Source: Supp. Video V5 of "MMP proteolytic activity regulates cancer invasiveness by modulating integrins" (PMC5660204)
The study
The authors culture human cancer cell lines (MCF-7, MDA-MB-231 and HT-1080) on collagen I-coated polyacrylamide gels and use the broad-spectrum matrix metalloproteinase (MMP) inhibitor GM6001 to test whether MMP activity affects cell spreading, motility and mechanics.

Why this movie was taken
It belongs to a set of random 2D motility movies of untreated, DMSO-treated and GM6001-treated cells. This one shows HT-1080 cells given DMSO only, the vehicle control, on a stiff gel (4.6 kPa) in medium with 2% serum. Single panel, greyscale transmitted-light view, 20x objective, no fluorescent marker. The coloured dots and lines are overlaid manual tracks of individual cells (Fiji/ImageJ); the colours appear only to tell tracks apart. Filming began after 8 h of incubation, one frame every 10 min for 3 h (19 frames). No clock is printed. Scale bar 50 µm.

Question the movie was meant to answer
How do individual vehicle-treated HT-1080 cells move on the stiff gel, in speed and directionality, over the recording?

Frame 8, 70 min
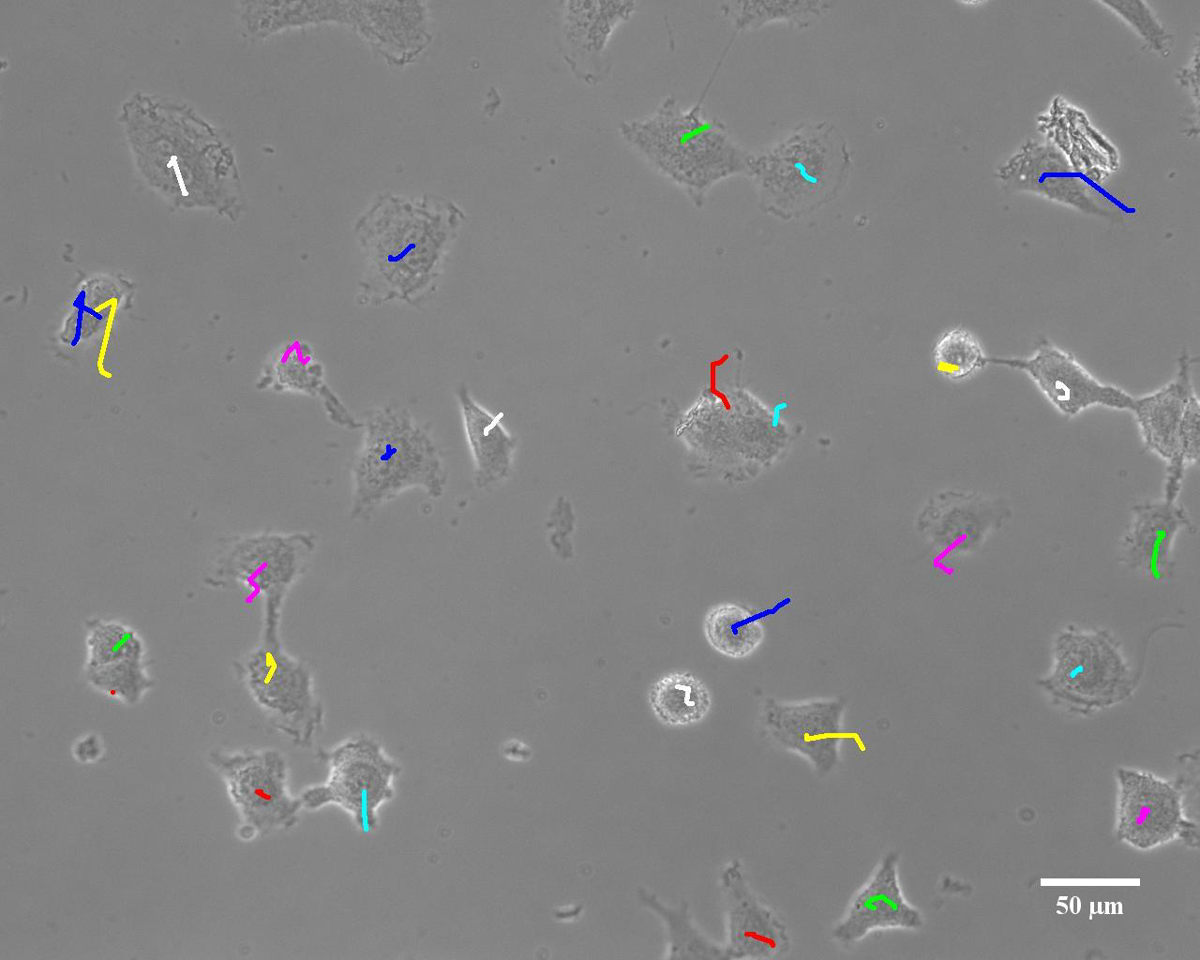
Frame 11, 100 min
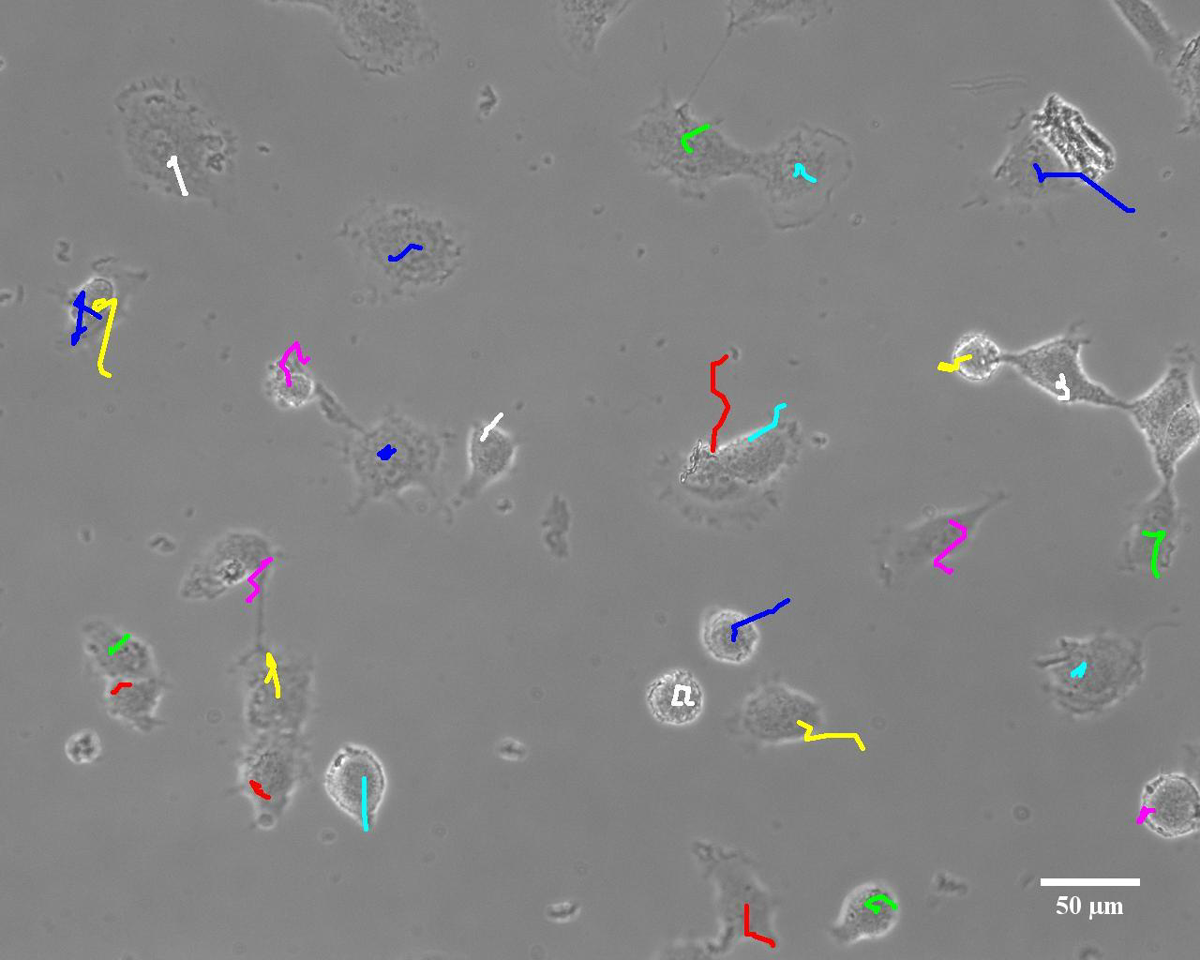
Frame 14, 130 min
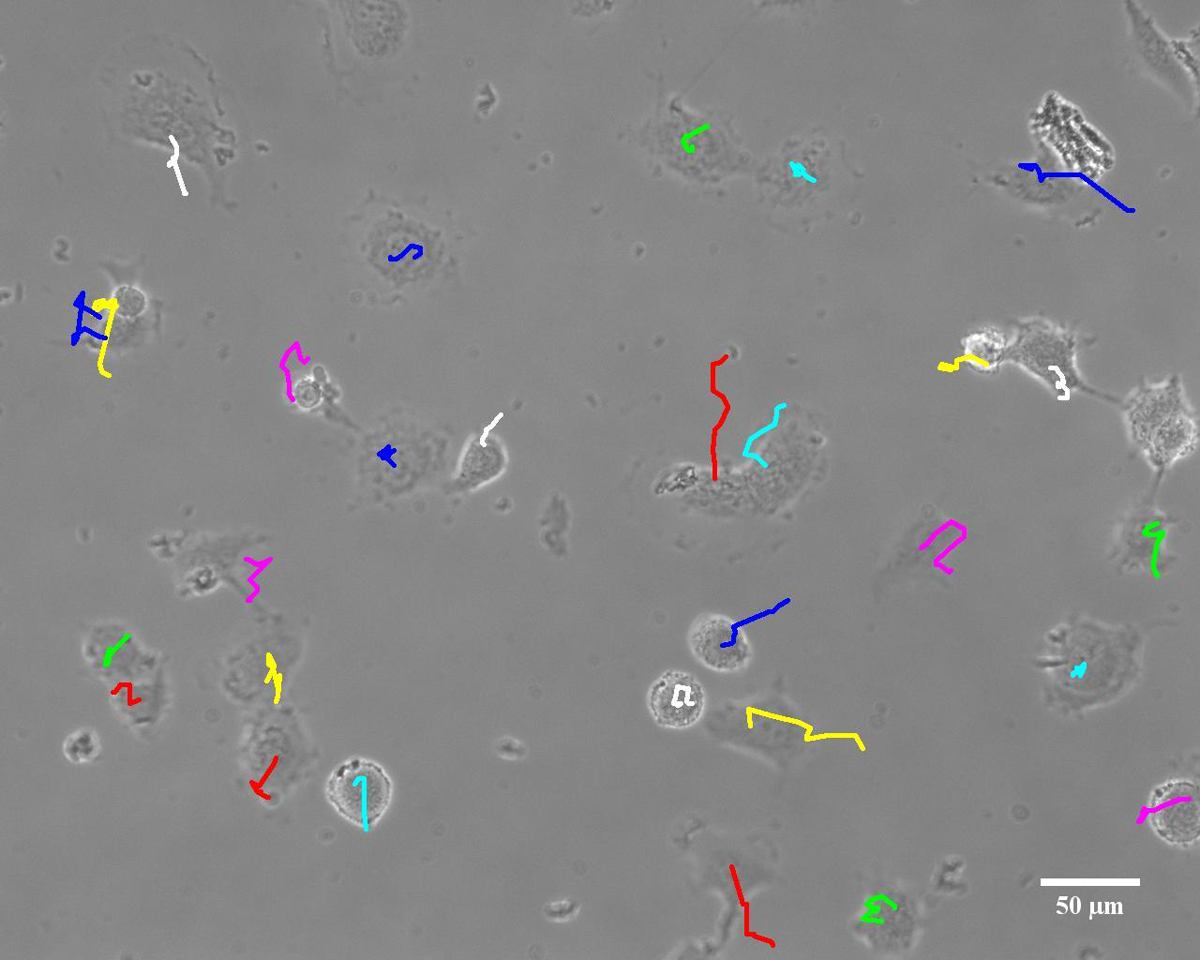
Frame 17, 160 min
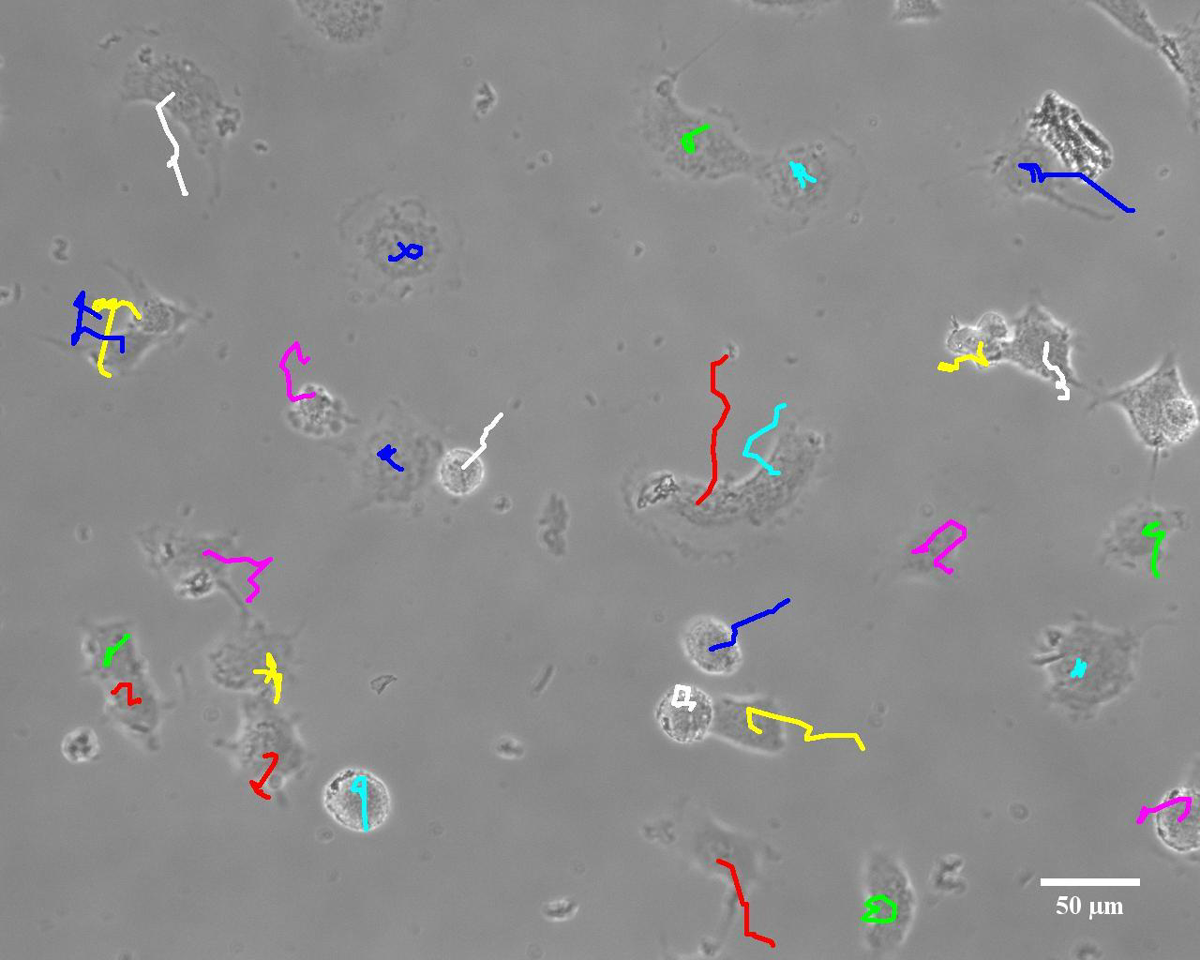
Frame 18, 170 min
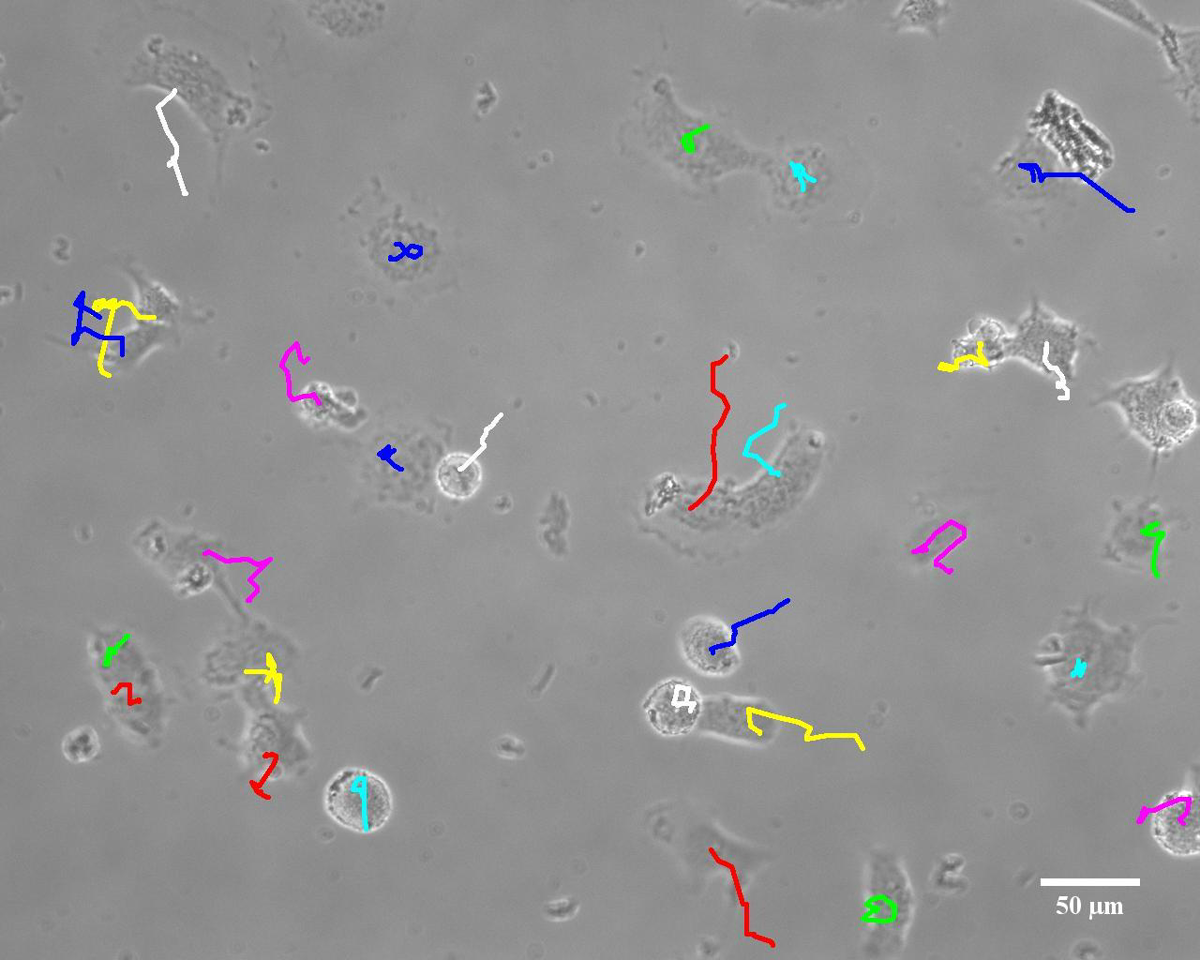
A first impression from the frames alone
Round cells accumulate over 3 h and none visibly completes a division. Seen: no cell is a clear sphere at 0 min. Cells become round at about 50, 60, 70, 100, 100-120 and 150 min. No furrow or daughter pair appears, and most do not respread; the chain cell turns lobed instead. The two below the central pair stay round for about 110-130 min. Established: mitotic cells round by adhesion loss and cortical tension, and usually cleave or respread. Inference: rounding starts steadily but exit looks blocked. That could be delayed mitosis, progressive adhesion loss on this coating, or stress from light, low serum or vehicle. It matters because this movie is the control for motility and spreading.

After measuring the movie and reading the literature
Control cells round up without visible division
In the vehicle-control movie six spread cancer cells ball up during three hours and none clearly divides; three were simply not filmed long enough to tell, two stay round longer than dividing untreated cells do, and one breaks into blebs, but without a DNA or viability marker the cause is untested.

What could not be tested comes first: there is no DNA or viability marker, no film beyond 180 min and no second HT-1080 DMSO field. The cause of rounding is therefore inferred.

The observation stands. Six of about 29 tracked HT-1080 cells in the vehicle-control movie become round, at about 50, 60, 70, 90-100, 90-100 and 150 min. None of the six clearly divides and none respreads. A seventh tracked cell, not listed by the first reader, blebs for most of the film.

The blocked-exit reading is only partly supported. In the same authors' untreated HT-1080 movie, 3 of 3 cells that round up on film cleave 50-90 min later, one of them partly off the frame. Cleavage is thus visible at this frame rate. Against that clock, three of the six control cells (teardrop, lower-right, spindle) had not been round long enough to judge. The teardrop matches untreated mitotic cells in size (36-37 against 36.5-39.4 um).

Two cells, upper and lower, outlast the clock (>=130 and >=110 min). They are smaller, with apparent volume about 0.6 of a mitotic cell, so I favour adhesion loss or stress. That argument is limited: they were smaller cells from the start, their rim brightness overlaps that of mitotic cells, the upper cell's texture does too, and the teardrop is just as dull inside. Mitotic delay in these two remains open. The sixth, the chain cell, turns into unequal blebs. I read this as blebbing or death, but its lobing starts about 70 min after rounding, when untreated cells cleave, so a failed cleavage is possible.

Of cells followed long enough, 0 of 3 cleaved against 3 of 3 untreated (p=0.05, post hoc, one field each); counting the chain cell as cleaved removes even that. An untreated MDA-MB-231 cell also stayed round >=110 min, so long rounding does not require DMSO. Starvation before seeding and 2% serum apply to every condition by protocol. Dish and vehicle cannot be separated.

The paper does not report this. Its figures for spreading and motility show no significant untreated-DMSO difference for HT-1080 (Figs 1 and 2), and no text on division or viability was found. The closest opened paper, PhotoFiTT (PMC12738901), already separates mitotic from stress rounding; PMC10165398 shows that adhesion-loss rounding resembles mitosis; PMC10778383 reports 0-5% spontaneous blebbing in HT-1080. What is left is one unreplicated instance. Seven of about 29 tracked control cells round or bleb, which users of this motility control may wish to know. A DNA marker, a viability dye and a longer film would decide.

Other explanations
1. Real mitotic delay in upper and lower at least (about 20%). For: >=130 and >=110 min against 50-90 min in 3 of 3 untreated cells. Of cells followed long enough, 0 of 3 cleaved against 3 of 3 (one-sided Fisher p=0.05, post hoc, one field each); if the chain cell did cleave this becomes 1 of 3 (p=0.2 by hand). The 0/6 against 3/3 value (p=0.012) ignores cut-off recording and is not used. A bright untreated MDA-MB-231 cell round >=110 min shows long rounding without DMSO. Against: small size.
2. All non-mitotic adhesion loss or stress (about 15%). Against: size of teardrop, nuclear change in lower-right.
3. All mitotic, all merely cut off (about 5%). Against: duration of upper and lower.
4. Focus/exposure artefact or other (about 5%). Excluded for outlines.
Cause (light, low serum, vehicle, dish) is untested. Serum and imaging interval are the same by protocol in the untreated movie, so alone they do not explain a difference; dish and vehicle cannot be separated with one field each.

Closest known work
Nearest: PMC12738901 (PhotoFiTT; opened in passages): label-free timing of rounding separates mitotic from stress-induced rounding; light delays division and increases arrested round cells in CHO. Same: round cells that do not divide. Differs: imposed near-UV/blue doses, known controls. PMC10165398 (opened in passages): HeLa interphase cells losing adhesion round in a way that superficially resembles mitosis. Differs: enzyme-induced, over 15 min. PMC10778383 (opened in passages): 0-5% of untreated HT-1080 bleb spontaneously on glass. Same: two blebbing cells here (chain, magenta). Differs: no long round state. Left as new: only an unreplicated instance in one HT-1080 vehicle-control field on a collagen gel. Abstract only, not opened: PMC10620154, PMC6172209, PMC8001778.

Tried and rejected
Automated area/circularity in fixed boxes failed when cells left the box or tracks crossed them; only its frame-1 outlines are used. Wider, overlay-aware masks work on round cells, fail on spread ones and do not cover lower-right, which was timed by eye. A whole-field script for all six movies returned nothing; sharpness was rerun only for the two HT-1080 movies. Interior darkness and granularity as signs of non-mitotic cells: rejected as a general criterion, because the teardrop is as dull and the upper cell's texture overlaps mitotic cells. An untreated cell already round on a spread skirt at 0 min, which respread, was left out of the 3 of 3. The p=0.012 test was dropped for ignoring cut-off recording.

